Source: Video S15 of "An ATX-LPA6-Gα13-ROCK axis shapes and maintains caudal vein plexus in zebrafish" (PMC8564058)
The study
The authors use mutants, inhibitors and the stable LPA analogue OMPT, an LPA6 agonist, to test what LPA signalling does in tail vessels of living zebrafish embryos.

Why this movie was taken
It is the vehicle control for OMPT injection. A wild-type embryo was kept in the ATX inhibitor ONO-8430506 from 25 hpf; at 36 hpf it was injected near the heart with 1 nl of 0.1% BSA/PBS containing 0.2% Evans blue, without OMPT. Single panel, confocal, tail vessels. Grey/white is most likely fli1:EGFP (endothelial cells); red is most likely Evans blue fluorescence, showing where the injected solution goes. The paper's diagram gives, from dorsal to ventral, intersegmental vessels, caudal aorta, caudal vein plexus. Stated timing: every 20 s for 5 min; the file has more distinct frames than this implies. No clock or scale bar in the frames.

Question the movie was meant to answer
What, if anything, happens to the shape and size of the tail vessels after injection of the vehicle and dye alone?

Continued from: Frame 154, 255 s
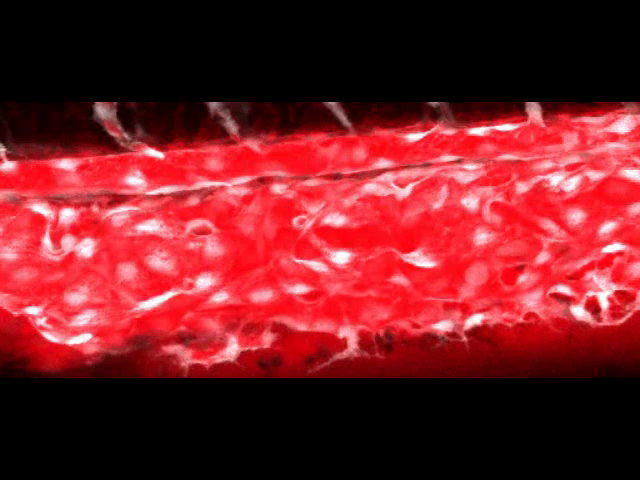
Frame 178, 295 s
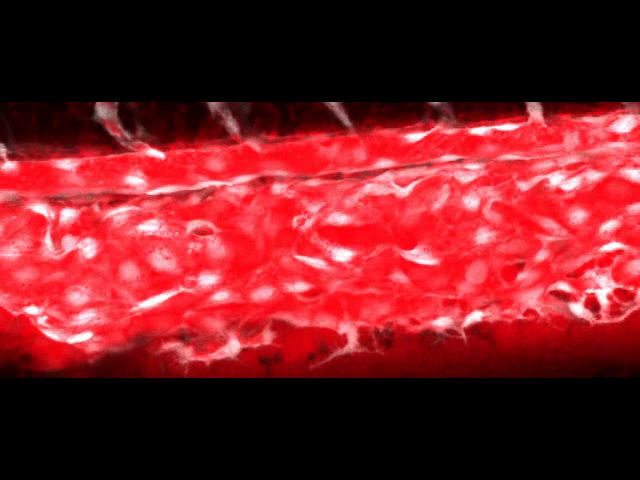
The plexus has almost returned to its starting depth, within about 1%, close to the end of the movie. Its ventral margin moves back toward the artery a little faster than before, while the artery keeps its calibre, the artery-vein slit stays open, and nuclei and branched ventral processes keep their places. Because the bed settles near its original size without going clearly below it overall, relief of an earlier stretch fits better than contraction, although a slow rise in endothelial tension cannot be excluded.

One bright mid-plexus cell gradually looks slimmer and more curved, as does an elongated cell near the heartward ventral wall. Neither pulls on its neighbours or narrows a channel, so small local shape changes, recoil of the plexus or a slight focus shift could explain them.

Evans blue stays high in the lumen and changes little in the tissue, so slow leakage remains possible but unproven.

With ATX inhibited and no LPA6 agonist added, fluid, dye and handling bring a mild, reversible widening and no sustained contraction. A contraction after OMPT would therefore be easier to attribute to the agonist, although this is one embryo and tension is unmeasured.

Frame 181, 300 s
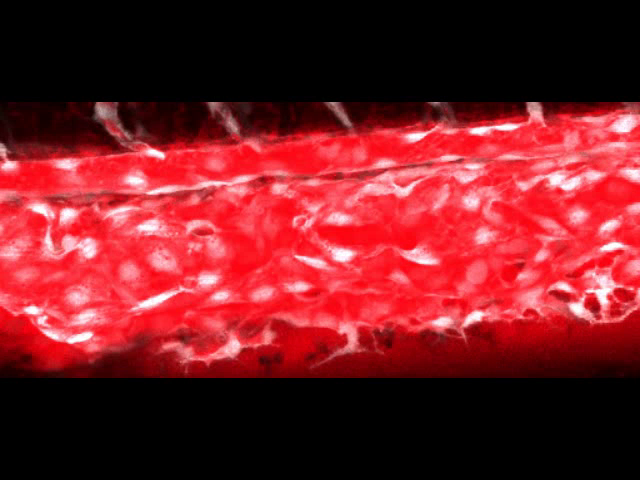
The plexus endothelium shows no visible response in these last five seconds: the artery, the artery-vein slit, the U-shaped strand and the branched ventral processes all keep their outlines. The slimmer, curved mid-plexus cell seen at 295 s also holds its shape, so it gives no sign of an ongoing contraction. The slight crispening of some edges is no more than image clarity, and the image is a repeat, so this adds no real observation time.

The tailward ventral gaps remain open between their endothelial strands. They hold far more Evans blue than the tissue beyond the margin and approach the lumen as displayed. They reached this level slowly, long after the channels around them filled, which fits escaped dye collecting in confined interstitial spaces better than perfused channels, though out-of-focus dye could look similar.

The movie ends with the plexus back near its starting depth after a mild widening, and with vehicle and dye alone having caused no sustained contraction while ATX was inhibited. That matches what a control without LPA6 agonist should show, in one embryo.

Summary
The caudal artery carries blood tailward, and the caudal vein plexus returns it through broad, interconnected endothelial channels, here with ATX inhibited and LPA signalling probably low. Evans blue entered the artery by 20 s, filled the tailward plexus by 27 s, crossed mid-plexus by 32 s and reached the heartward channels by 42 s. Over the same period the plexus widened: its depth, from artery to ventral margin, rose smoothly from the first step, before dye arrived, to about 6% above the start at 52 s (nearly 8% at the heartward end). It then eased slowly, to about 5% at 100 s, 3% at 217 s and 1% at 295 s. The artery kept its calibre within a few percent. Transient dark objects, probably blood cells, came and went until about 110 s; one cluster held its place for about a minute. Dye slowly built up in the mid-plexus slits, tailward gaps and tissue beyond the ventral margin. The heartward ventral bulge stayed filled.

The movie holds 31 distinct images, each repeated for about 10 s of the time used here. At the stated 20 s interval they would span 10 min, so all times may be too short by half, and flow speed cannot be read.

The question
Vehicle and dye alone caused no sustained contraction of the tail vessels. They were accompanied by a mild, reversible widening of the venous plexus, not of the artery. The widening appears at every position measured along the tail, and its gradual outward displacement grows toward the ventral margin, so simple drift cannot explain it; a slight tilt of the embryo could contribute. In the paper's next movie, probably the OMPT-injected counterpart, a similar plexus also widens first, then collapses to roughly 60% of its starting depth in much of the tail. The control therefore answers clearly for contraction of that size. It is one embryo, without measured tension or pressure.

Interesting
1. The plexus widens before dye reaches it and recovers over minutes, while the artery barely changes. Injected volume stretching a compliant venous bed is the likeliest cause, with flow recovering after handling or tilt as alternatives. Confidence is high for the widening, moderate for the cause. Sham puncture and graded injection volumes, with and without ATX inhibitor, imaged as z-stacks, would test whether LPA signalling sets venous stiffness.

2. Evans blue rises outside the lumen: tailward tissue gains first and levels off by about 120 s, heartward tissue is still gaining late, and the mid-plexus slits take over a minute to match the lumen. Sharp dark spots in the tissue stay put and may be interstitial cells. Slow escape of unbound dye is moderately likely; another movie of the paper shows a brightly filled plexus with almost no signal beneath it, so out-of-focus light is not inevitable, though settings may differ. Here a saturated lumen could still hide rising out-of-focus signal. Unsaturated imaging of small and large dextrans, with and without ATX inhibitor, would test it.

3. Intersegmental vessels remain mostly unfilled beside a full artery; one takes dye only proximally and slowly. They may be incompletely lumenised or poorly perfused. Confidence is moderate for poor filling, low for its cause. Z-stack angiography with labelled red cells, alongside untreated siblings, would distinguish these.

